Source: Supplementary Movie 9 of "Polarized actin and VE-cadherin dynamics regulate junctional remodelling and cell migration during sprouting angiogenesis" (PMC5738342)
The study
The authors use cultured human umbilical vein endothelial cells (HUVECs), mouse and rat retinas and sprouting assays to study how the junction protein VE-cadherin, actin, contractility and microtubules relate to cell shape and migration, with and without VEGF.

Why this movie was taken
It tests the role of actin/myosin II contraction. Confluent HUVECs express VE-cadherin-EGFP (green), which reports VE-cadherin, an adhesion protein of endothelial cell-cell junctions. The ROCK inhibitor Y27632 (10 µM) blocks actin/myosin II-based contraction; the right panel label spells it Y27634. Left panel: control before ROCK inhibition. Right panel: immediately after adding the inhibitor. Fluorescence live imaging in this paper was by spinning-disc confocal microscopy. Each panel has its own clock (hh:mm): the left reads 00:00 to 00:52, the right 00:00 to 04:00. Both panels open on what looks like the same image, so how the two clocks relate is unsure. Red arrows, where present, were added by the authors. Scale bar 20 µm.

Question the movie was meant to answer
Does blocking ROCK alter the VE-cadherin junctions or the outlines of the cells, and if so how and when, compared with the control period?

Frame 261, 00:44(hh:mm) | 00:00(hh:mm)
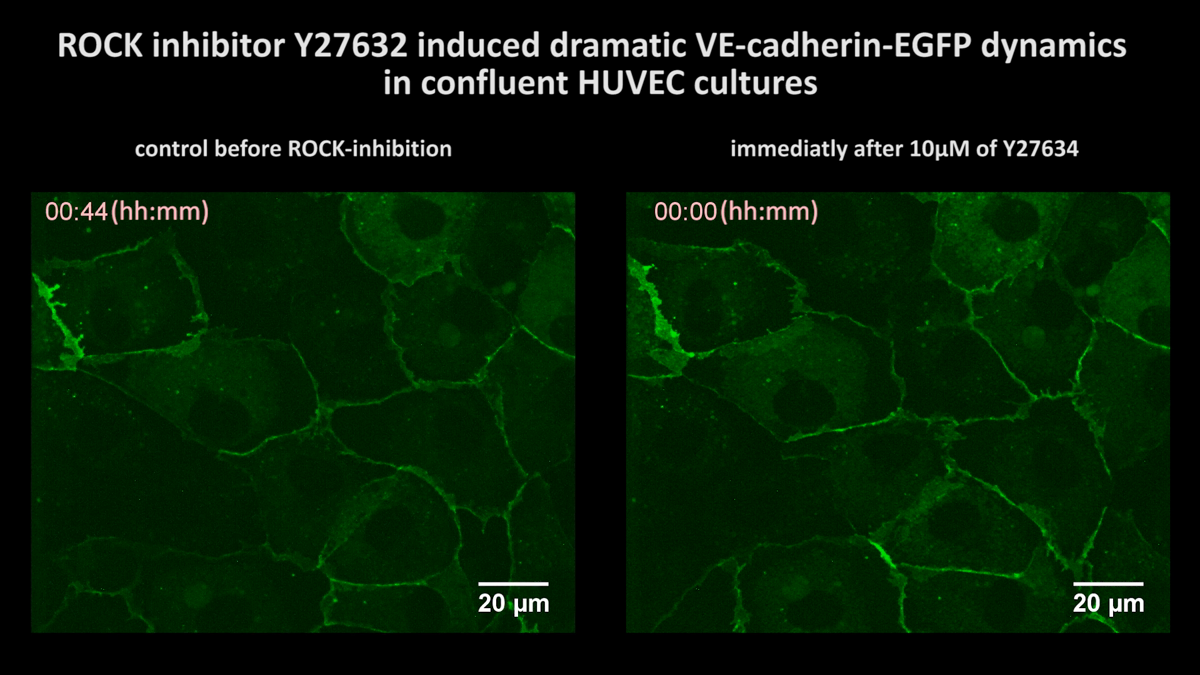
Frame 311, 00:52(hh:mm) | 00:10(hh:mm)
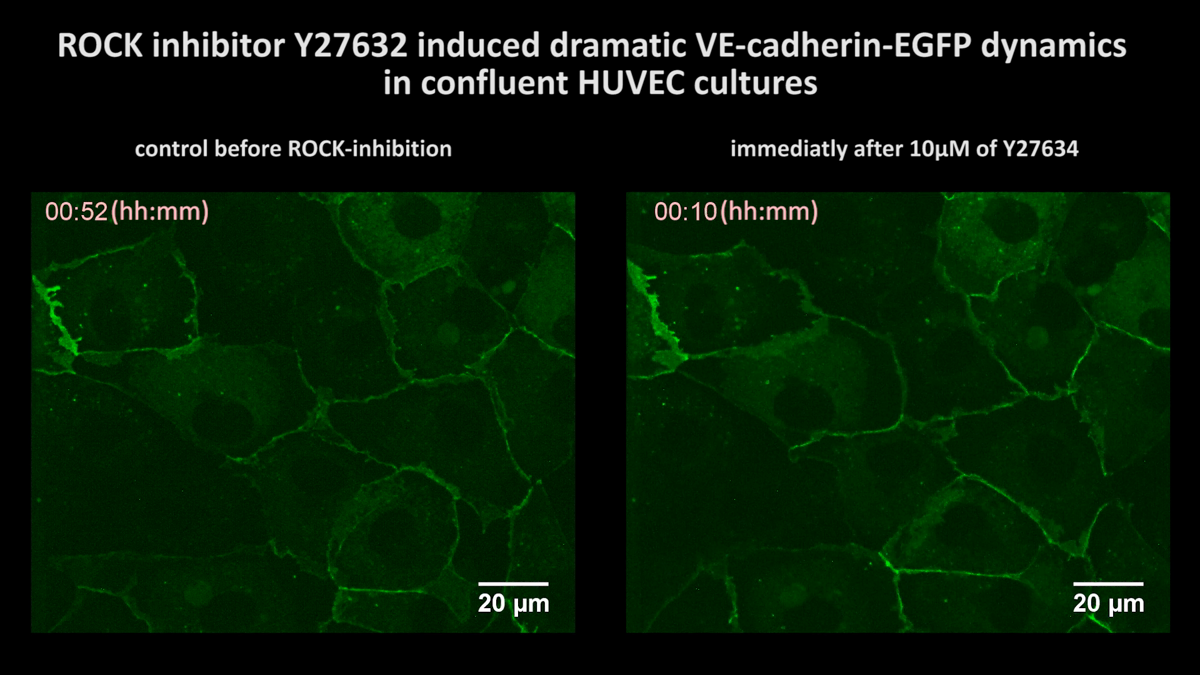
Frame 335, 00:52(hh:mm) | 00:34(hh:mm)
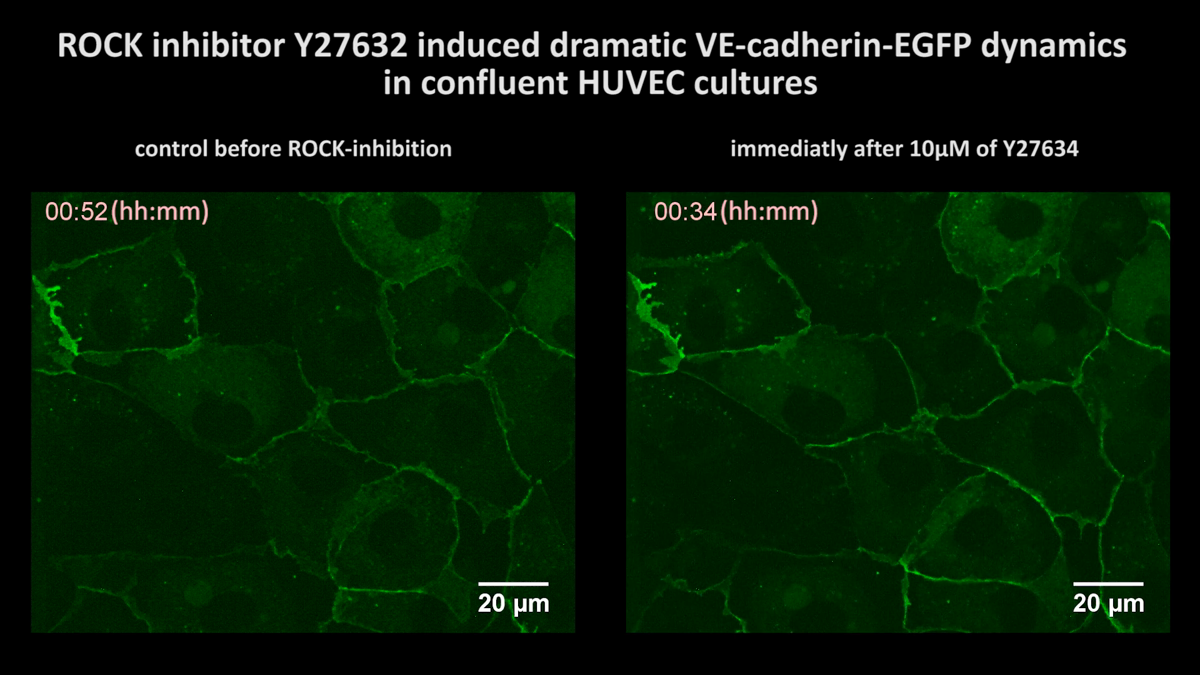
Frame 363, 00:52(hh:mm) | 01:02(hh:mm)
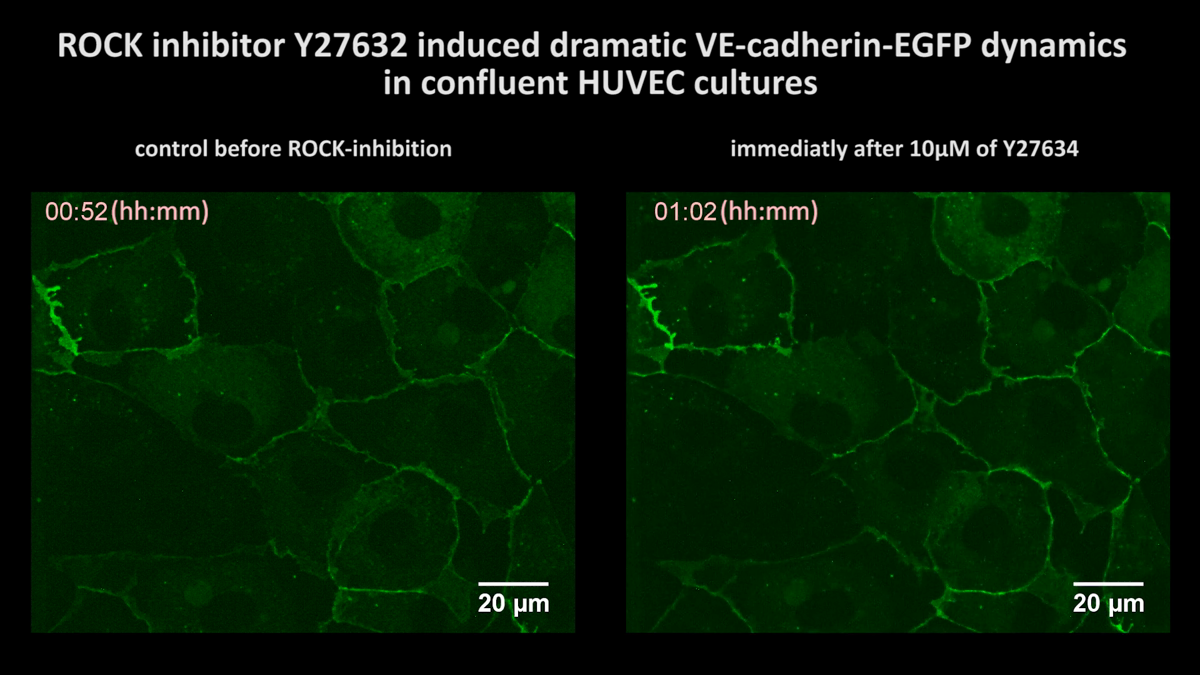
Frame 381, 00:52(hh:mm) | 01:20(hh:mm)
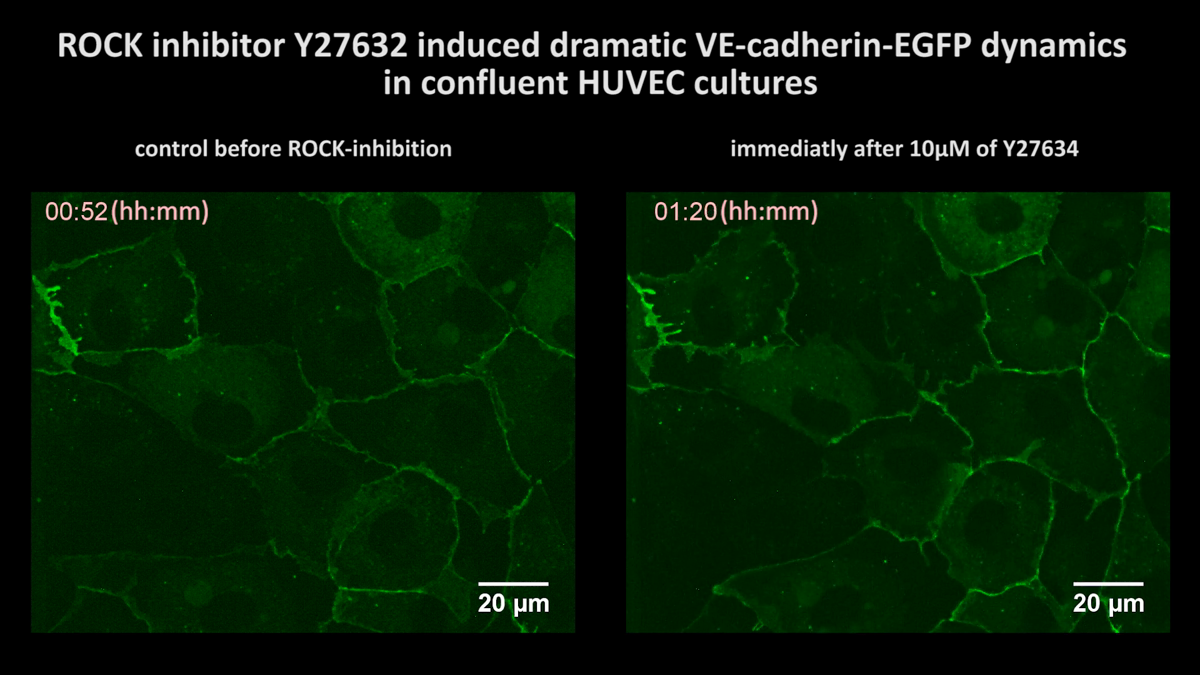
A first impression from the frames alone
The longest fingers grow from a contact that was already spiked before the likely drug addition. Seen: between 00:34 and 00:52, with contractility intact, the thick ragged band condenses into a strip with short inward spikes. After about 00:54 the spikes lengthen at the same site, into a comb by 01:20 and long fingers by 01:40 to 02:02. No other contact makes a comparable set. Inference: ROCK inhibition may amplify folds that contraction normally keeps short, so a contact's earlier state may predict its response. Equally, growth may simply continue a trend that began in control, which would weaken the clearest apparent drug effect.

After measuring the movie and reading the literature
Small junction spikes lengthen after ROCK inhibition
At one contact between blood-vessel cells, four VE-cadherin fingers grew to about 7-10 µm or more after a contraction-blocking drug, three of them from short spikes already there, but a contact without spikes also grew fingers, so one film cannot show that earlier spiking predicts the response or that the drug caused it.

The tests that would settle this (vehicle film, washout, many contacts scored before and after drug) do not exist in the material. What follows is one contact in one film.

The 'after inhibitor' panel replays the control for 00:00-00:52. Supplementary Fig. 5a, matched by eye, puts the authors' time zero at right-panel 00:52-00:54. The first reader's date for the drug is well supported; the panel label misleads.

The spikes are real and older than described. One is visible at 00:02 and another from about 00:14, while a thick band condenses to a strip. In control they rose and fell within about 5 µm: one grew 6.0 µm/h early, and two shortened at 00:30-00:52. After the drug, 4 of 4 fingers lengthened. Of the two fitted, the top rose from a median of 3.0 to 7.6 µm, breaking at 01:24 (01:14-01:32), and the bottom from 1.9 to 6.8 µm, breaking at 01:06 (00:53-01:18); at the highest threshold the latter interval opens at 00:48. A simple continuation of control is unlikely, but the top finger's half-hour lag and the bottom finger's wide interval stop the film from assigning the change to the drug. The bottom finger lengthened as its base moved left under a still tip; the other three extended mainly at the tip.

Does earlier spiking predict the response? Three of four fingers have a control precursor, but one nearly vanished first and the fourth was new. The claim that no other contact makes a comparable set fails: a thin, unspiked central contact made a dimmer fan whose longest member peaked near 11 µm. The authors chose that fan for their figure. With one pre-spiked contact, the rule is untested.

In the two other movies opened, short spikes occur without ROCK inhibitor: before VEGF in Movie 8 and in condensing plaques in Movie 2. Neither has a comb this long, by eye.

The source paper already reports more and longer invaginations with Y27632 than with DMSO (Fig. 5g,h). Finger-like asymmetric junctions are a known class, and their pacsin2 response to brief Y-27632 has been measured. Left as new is the continuity of three fingers with control spikes. My reading, about 60% likely, is that loss of contractility lets ordinary and newly formed spikes lengthen. Cause, pulling cell and tubular nature are inferred. It is a small refinement.

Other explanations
1. Growth continues a control trend: about 10%. For: F2 and the shared F3/F4 track grew early in control (6.0, 2.4 µm/h). Against: F1 and F2 shortened at 00:30-00:52; F1 and F4 steepen later.
2. Spontaneous migration or retraction of the left cell, or medium exchange, coincides with the drug: about 25%. For: F4 base retreat, F1 lag, untreated short spikes. Against: a simultaneous fan elsewhere in the field and the fixed DMSO comparison; neither replaces a vehicle film.
3. Earlier state predicts response (reader's inference): about 15% as a real rule; can coexist with the main explanation. For: 3 of 4 fingers have a precursor. Against: F2 nearly vanished, F3 was new, the central fan began thin and unspiked. One pre-spiked contact cannot test it.
4. Display artefact: under 5%; drift and saturation excluded, focus not measured. Brightness does make this comb outshine the central fan.

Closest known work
Nearest opened: PMC5738342 (source, passages read). Same: Y27632 raises invagination number and length over DMSO. Left as new: only that 3 of 4 fingers at one contact are continuous with control spikes.
PMC4947187 (Dorland 2016, passages read): asymmetric focal adherens junctions in HUVEC that move toward the pulling cell; 10 min of Y-27632 lowered the pacsin2-positive fraction. Similar geometry; differs in duration and readout, and sits in tension with calling these fingers tension-dependent asymmetric junctions.
PMC13404086 (2026, passages read): asymmetric junctions or cadherin fingers are double-membrane tubes from leader into follower cells; passages returned did not mention ROCK inhibition.
PMC6159904 (Hayer 2016, engulfed cadherin fingers): NOT opened, known only through citations.
PMC8110786 (Malinova 2021): opened for keywords; only its reference list matched.

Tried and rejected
Whole-panel branch counting: rejected because it scored ordinary junction segments as branches (mean 4-6 µm even in control). For the record it showed no drug rise away from this contact: branches over 5 µm per frame 10.9, 8.2, 9.5, 8.7, 11.7 in successive periods; it gave left-contact branches up to 16.2 µm in control, also false. It therefore neither supports nor refutes. Backward tracking of F3 merged with F4 before about 01:02; its origin was read from images. Lengths after 01:54 jump at forks and were left out of the fits (which end at 01:52). The central-finger measure is noisy (4.1 µm at 01:36, 1.8 at 02:14) and shows only a peak. A check stopped for memory after printing geometry; a check at file saving after its figure.

